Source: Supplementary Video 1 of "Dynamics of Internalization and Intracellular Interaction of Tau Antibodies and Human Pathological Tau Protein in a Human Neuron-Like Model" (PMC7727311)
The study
The authors differentiate human SH-SY5Y neuroblastoma cells with retinoic acid and BDNF into neuron-like cells, and use live imaging to follow tau antibodies and paired helical filament-enriched tau (PHF) from human brain.

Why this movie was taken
It is one of three, each with a different antibody; here it is the mouse IgG1 tau antibody 4E6. Cells were pre-incubated for 16 h with 50 µg/mL Alexa Fluor 488-tagged PHF (green), washed, and given 20 µg/mL 4E6 tagged with CypHer5E (apparently red), a pH-sensitive dye that fluoresces only in acidic compartments such as endosomes or lysosomes. Hoechst marks nuclei (blue); brightfield is grey. Red and green overlap looks yellow. Live imaging, 60x oil objective, one image every 5 min for up to 140 min; antibody was added within the first 5 min of observation. No clock or scale bar is visible. The first and last frames show different cells, so the file may join several fields; this is unsure.

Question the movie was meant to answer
Where and when does antibody signal appear in PHF-loaded cells, and how does its position relate to the PHF over time?

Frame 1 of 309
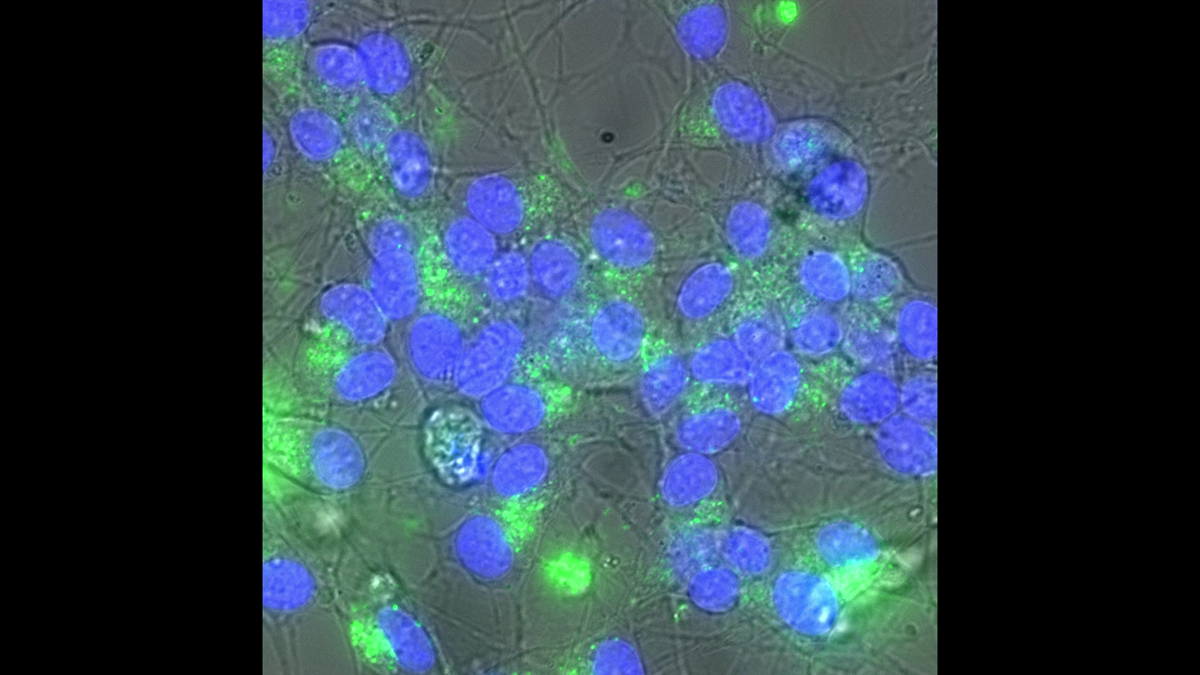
These neuron-like SH-SY5Y cells have already taken up human PHF tau and now hold it in many small perinuclear compartments, probably late endosomes and lysosomes. The PHF label appears as discrete puncta packed into the cytoplasm beside the Hoechst-stained nuclei, often on one side, where such organelles commonly gather around the microtubule-organizing centre. Loading is uneven: some cells hold dense clusters, neighbours only scattered grains. A few large, bright, blurred masses may be PHF aggregates, debris or heavily loaded cells out of focus. Fine neurites form a mesh between the cell bodies, as expected after retinoic acid and BDNF, and most nuclei are smooth and oval; one rounded, granular body is probably a dying cell.

In other neuronal work, tau antibodies enter by Fcγ receptor-mediated or bulk endocytosis, and vesicles then acidify as they mature toward lysosomes. The experiment asks whether 4E6 follows that route and reaches the compartments holding PHF. CypHer5E fluoresces only once acidified, so antibody in the medium or on the cell surface would stay dark. No clear CypHer5E signal is visible yet, so there is no evidence of 4E6 in acidic vesicles: the cells are PHF-loaded, at or before the start of antibody uptake.

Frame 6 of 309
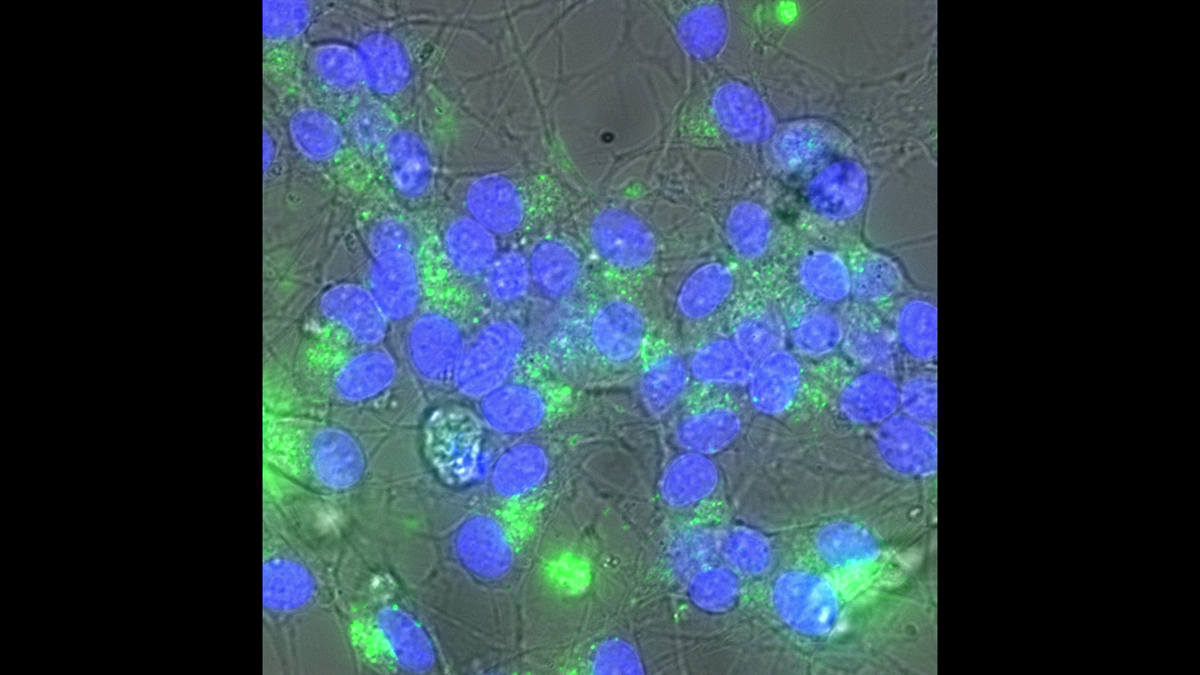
The cells show no visible change. The PHF-loaded compartments keep the same positions and brightness beside their nuclei, down to individual puncta, and there is still no CypHer5E signal to show 4E6 in an acidic compartment.

This stillness should not be read as halted vesicle traffic. In living cells, endosomes and lysosomes usually shift measurably within 5 minutes, so puncta this fixed suggest that these movie frames probably repeat a single acquired image: at one image every 5 min, 140 min would yield only about 29 time points per field, far fewer than 309. The interval therefore adds no evidence about how quickly 4E6 enters. The cells remain at the PHF-loaded baseline, and the lack of CypHer5E signal fits antibody that is not yet added, still outside the cells, or inside vesicles too few or too weakly acidic to detect.

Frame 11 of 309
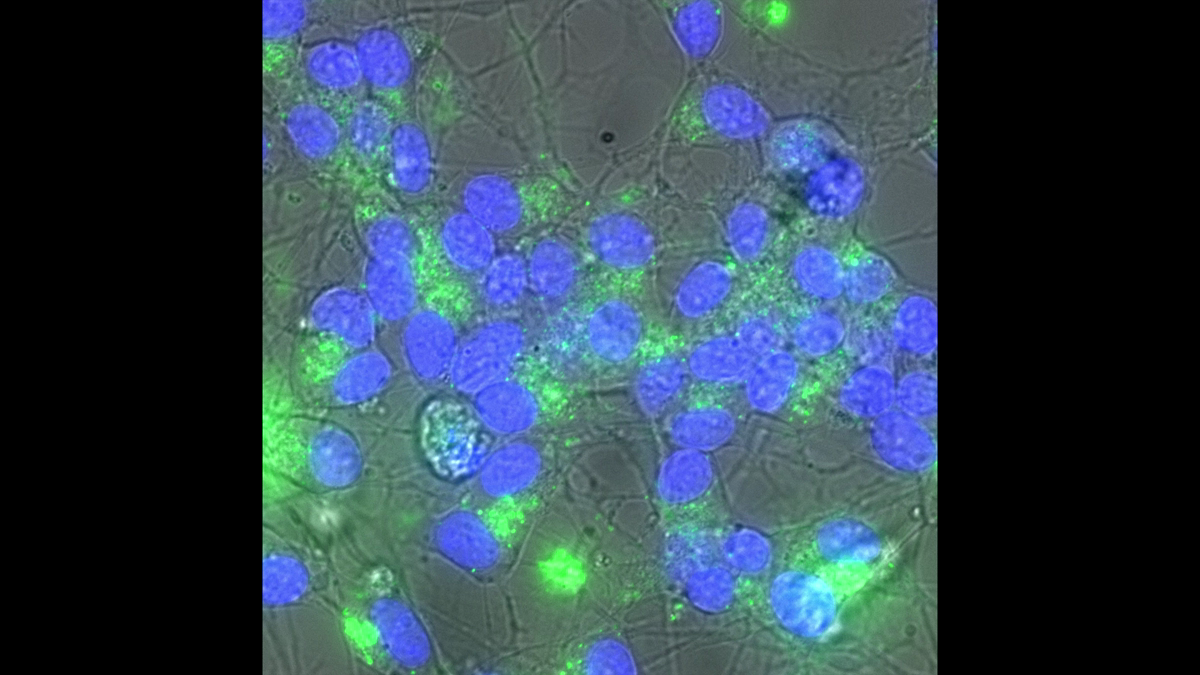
The cells are alive and moving their contents: PHF-loaded compartments have rearranged within their perinuclear clusters, while each cell's load stays on the same side of its nucleus. That pattern fits endosomes and lysosomes making short, motor-driven movements along microtubules around a stable gathering point. Some clusters look more compact, as in the cell below the granular dying body, but a small focus change could contribute. That cell's nucleus has also moved and tilted more than its neighbours', beyond the slight drift of the whole field, probably because the cell body is pulling against its attachments and neurites. The dying cell remains granular and in place.

This supports the earlier reading that the still frames repeated one acquisition; this is probably the next time point, about 5 min later. There is still no visible CypHer5E signal. If 4E6 has been added, it has not yet accumulated detectably in acidic compartments, although surface-bound or newly internalized antibody could be present but dark.

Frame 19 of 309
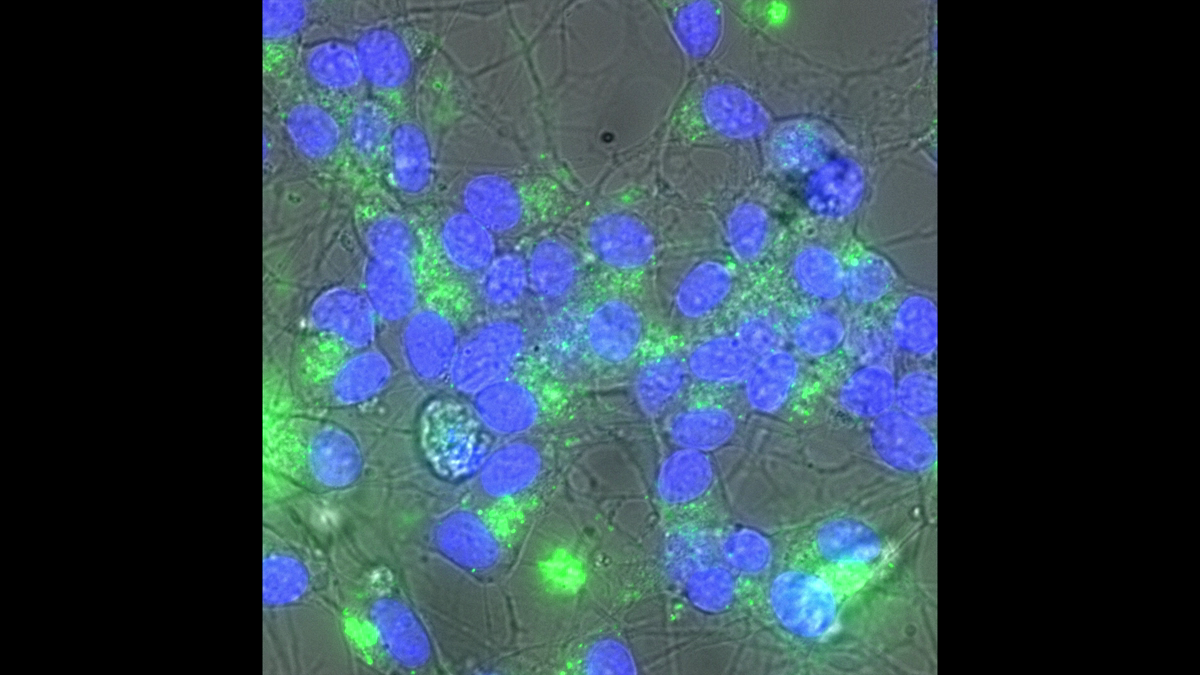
The cells show no visible change: each PHF-loaded compartment stays in place beside its nucleus, and nuclei, neurites and the granular dying cell all hold their positions. Vesicles that rearranged between the two earlier images would be unlikely to freeze in every cell at once, so this is probably the same acquisition held on screen, not a pause in transport. A hold of roughly ten movie frames per 5 min time point would also fit about 29 time points spread over 309 frames.

The interval therefore gives no new information on how fast 4E6 enters. There is still no clear CypHer5E signal, either on the PHF puncta or apart from them, so the cells have not detectably accumulated antibody in acidic compartments at this time point. Dark antibody at the cell surface or in early, weakly acidic endosomes remains possible.

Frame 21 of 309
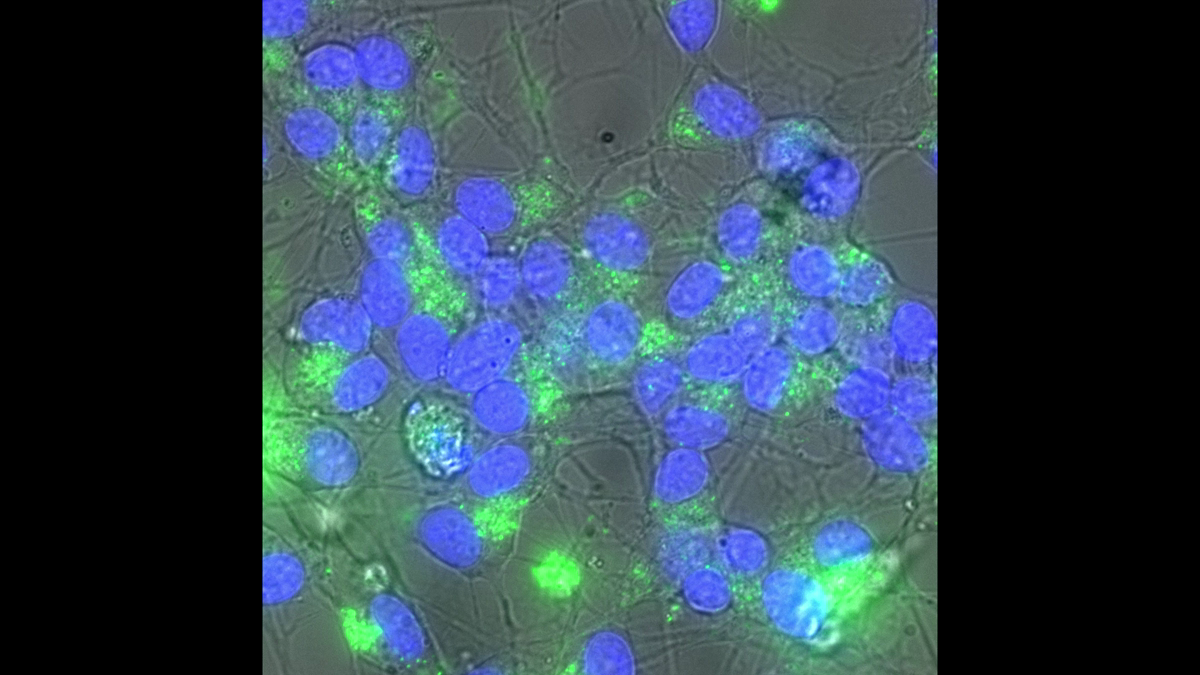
The cells keep transporting their PHF cargo: individual puncta have rearranged, but each loaded cluster stays on its side of the nucleus, as expected for short-range endosome and lysosome movements around a stable gathering point. Some crispness and dark spots within nuclei, possibly nucleoli, may reflect a slight focus change.

The cell bodies also shift unevenly. The granular dying cell and the loaded cell below it move farther than the cells at the centre, so stage drift alone cannot explain it; tension through neurites and cell contacts probably contributes. The dying cell now shows a small Hoechst-positive piece at its edge, which could be a nuclear fragment or DNA coming into focus.

This sudden change supports a hold of about ten frames per acquisition, making this probably the third image, about 10 min in. No clear CypHer5E signal appears. By the stated protocol antibody should already be present, but nothing in the image shows that it is, so the absence means either a pre-antibody baseline or 4E6 not yet concentrated in acidic compartments.

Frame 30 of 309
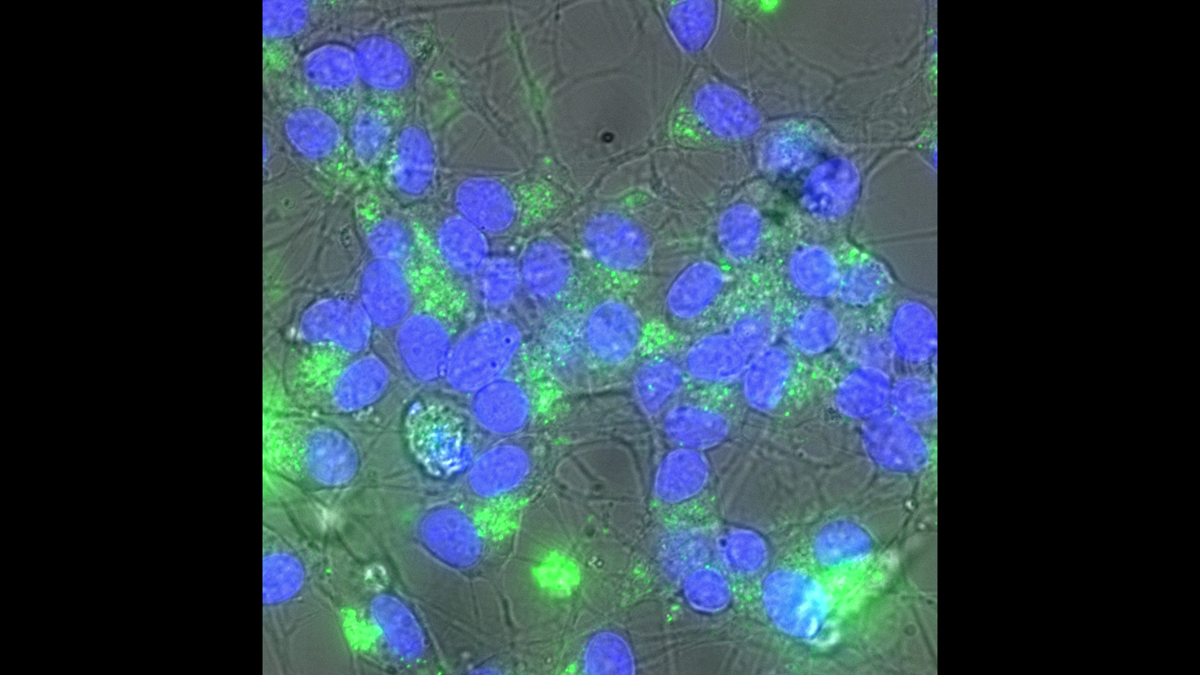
The cells show no visible change: every PHF-loaded compartment, down to single puncta in the crowded cytoplasm between nuclei, keeps its position and brightness, and the nuclei, neurites and granular dying cell also stay put. The Hoechst-positive piece at the dying cell's edge neither grows nor separates, so there is no sign here of further nuclear break-up. Because these same compartments rearranged at each earlier step, this is almost certainly the third acquisition, probably about 10 min in, still held on screen.

No CypHer5E signal is distinguishable, either on the PHF puncta or apart from them. The state therefore remains as before: PHF sits in perinuclear compartments, and 4E6 has not detectably accumulated in acidic ones. Since this is probably one image held, the continued absence does not lengthen the measured delay in antibody uptake or acidification.

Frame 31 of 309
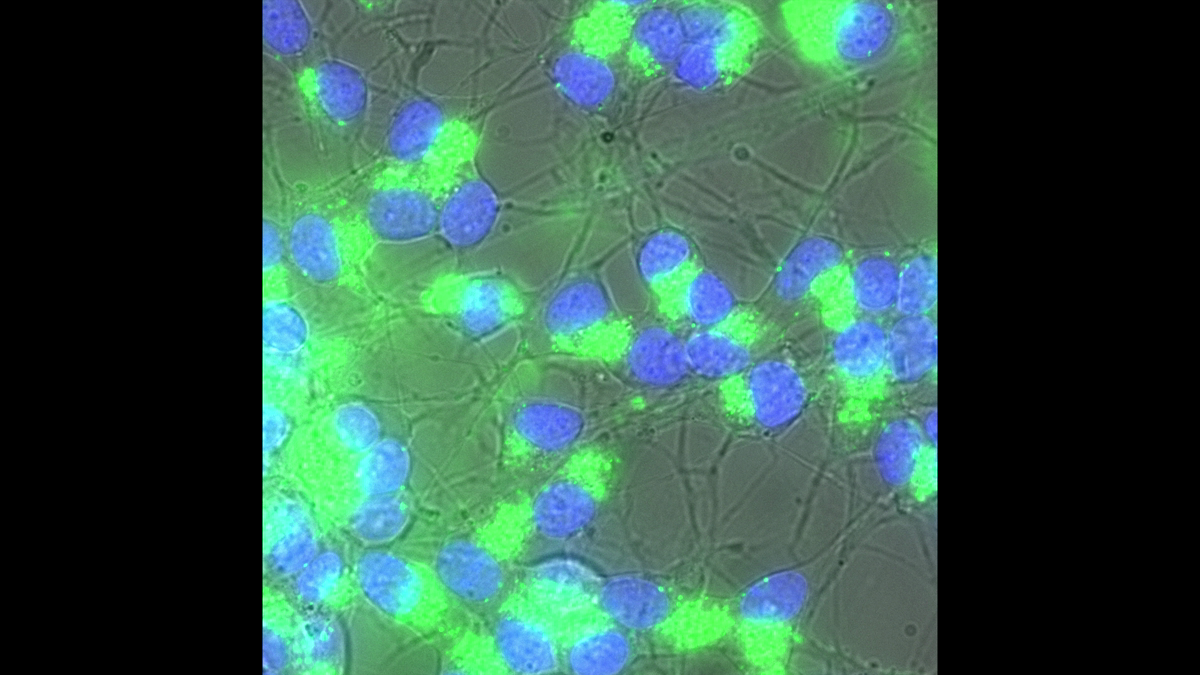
These are different cells, so the apparent jump in PHF load is a comparison between two populations, not uptake over time. No nucleus or neurite from the previous field can be matched here, while a dark speck stays in exactly the same place, as expected for dirt in the optics of the same microscope.

In this sparser group, most cells pack PHF into a dense cap against one side of the nucleus, with a few separate puncta around it. This fits the same perinuclear gathering of endosomes and lysosomes, but with more cargo, perhaps because fewer cells share the PHF, although different exposure or display scaling could also brighten it. Long neurites cross the open spaces.

No CypHer5E signal is evident. The dense PHF does not hide it: inside the caps the antibody channel carries only the texture of the cells, so any acidified 4E6 is below what the display can show. The change of field also means that the time since antibody addition is unknown here.

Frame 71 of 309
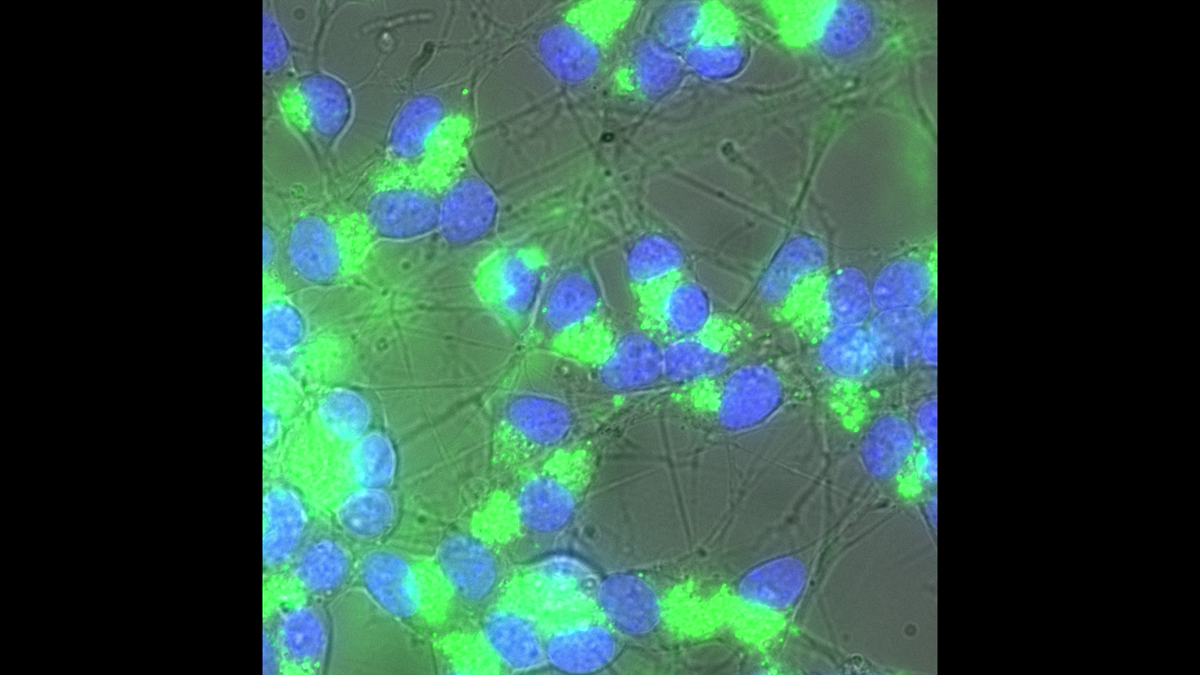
The cells keep reorganizing, with little sign that their PHF load is growing or clearing. PHF caps change outline and shed or regain peripheral puncta, yet mostly stay against the same face of the nucleus, consistent with short-range vesicle transport around a stable gathering point. The rounded cell left of centre changes most: it shifts toward its neighbour, its nucleus is displaced, and PHF that flanked the nucleus now curves around it. Meanwhile the central and right-hand clusters move toward that cell while the trio above it barely moves, so stage drift cannot explain everything; contractile tension through neurites and contacts is likely.

The rearrangements come in four abrupt steps, probably 20 min of real time. At this pace, the movie left after the cut would hold about 28 images, matching 140 min, so this field may be the main series. No CypHer5E signal is evident, even inside the dense PHF caps, so detectable antibody acidification probably lags exposure by more than several minutes.

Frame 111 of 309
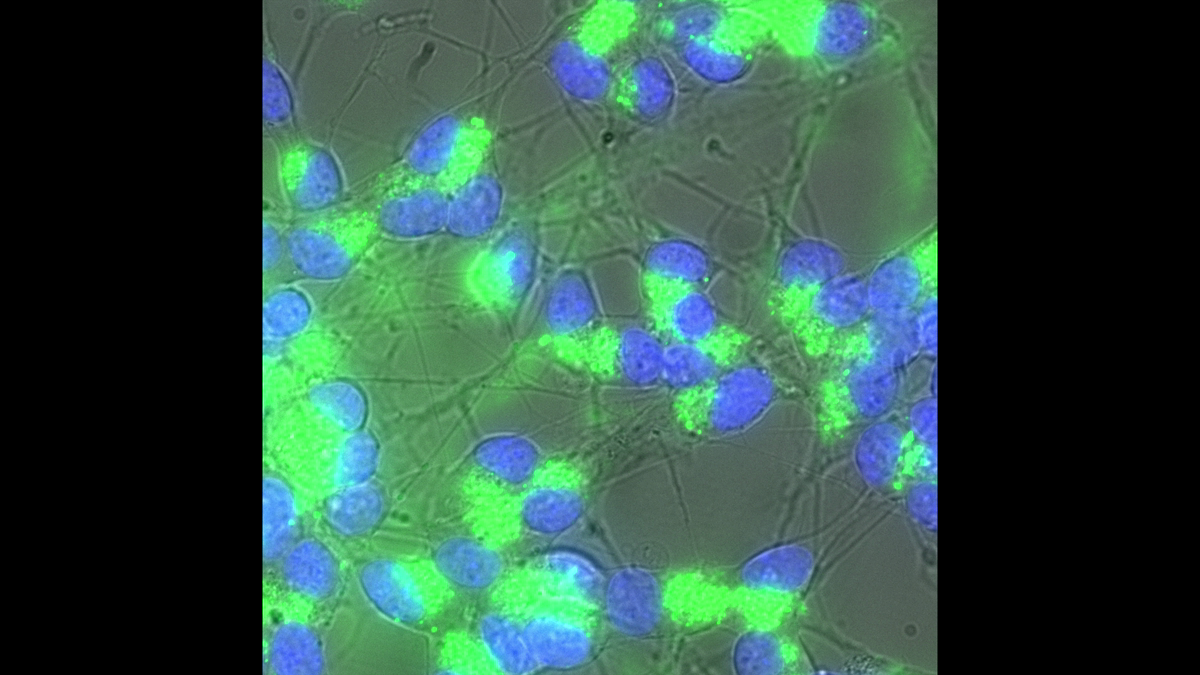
The cell bodies are now moving as well as their vesicles, and they carry their PHF load with them. The clearest case is the cell at the upper left, which slides about a nucleus length toward its loaded neighbour in successive steps of the same direction, its PHF cap still against the same side of its nucleus. Its route follows the processes joining the two cells, so actomyosin tension or microtubule motors probably pull the nucleus and perinuclear organelles as one unit. That neighbour's nucleus tilts, and its PHF cap tapers toward the trio. In the lower-central group, nuclei shift and PHF clusters pack together into one mass; this could be cells pressing together and does not show vesicle fusion or PHF transfer. In the rounded cell, the PHF that curved around the nucleus gathers back to one side.

No CypHer5E signal appears on or off the PHF, probably about 40 min into this field. Detectable 4E6 acidification therefore seems slow, or the amount taken up so far is too small to show.

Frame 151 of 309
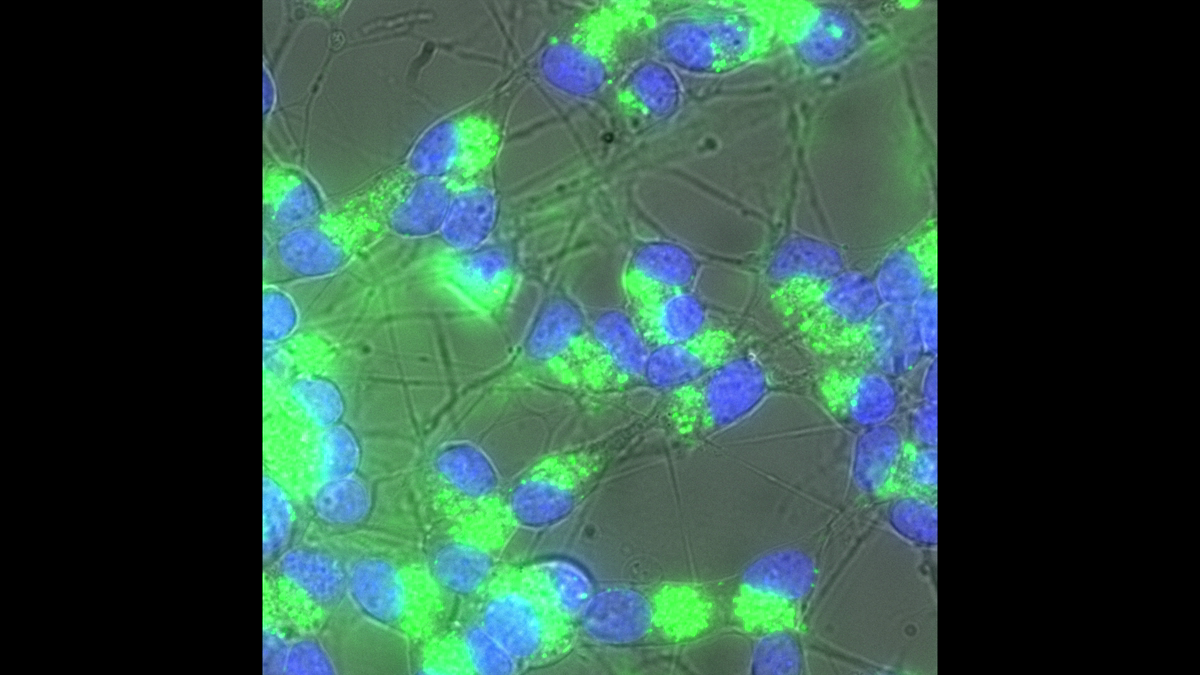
The cells keep pulling apart and reshaping, and each carries its own PHF load. Two loaded clusters near the bottom, previously touching, part into separate caps, and a gap also opens between the pair of cells below the central group. These clean separations support the earlier caution that crowded PHF masses were neighbouring cells pressed together, not fused compartments. In the right-hand cell of that pair, the cap loosens into distinct puncta and stretches toward the thick process leading to the central group, probably as microtubule motors spread vesicles into its base while the cell body elongates.

The rounded cell changes most: a bright PHF-positive spot appears beside its nucleus, enlarges, then is no longer distinct as PHF sweeps beneath the nucleus. Vesicle clustering or cell rotation could explain this, and blur prevents a choice.

Probably about 60 min into this field, there is still no convincing CypHer5E signal, even within the PHF caps, so acidified 4E6 remains below detection in every cell.

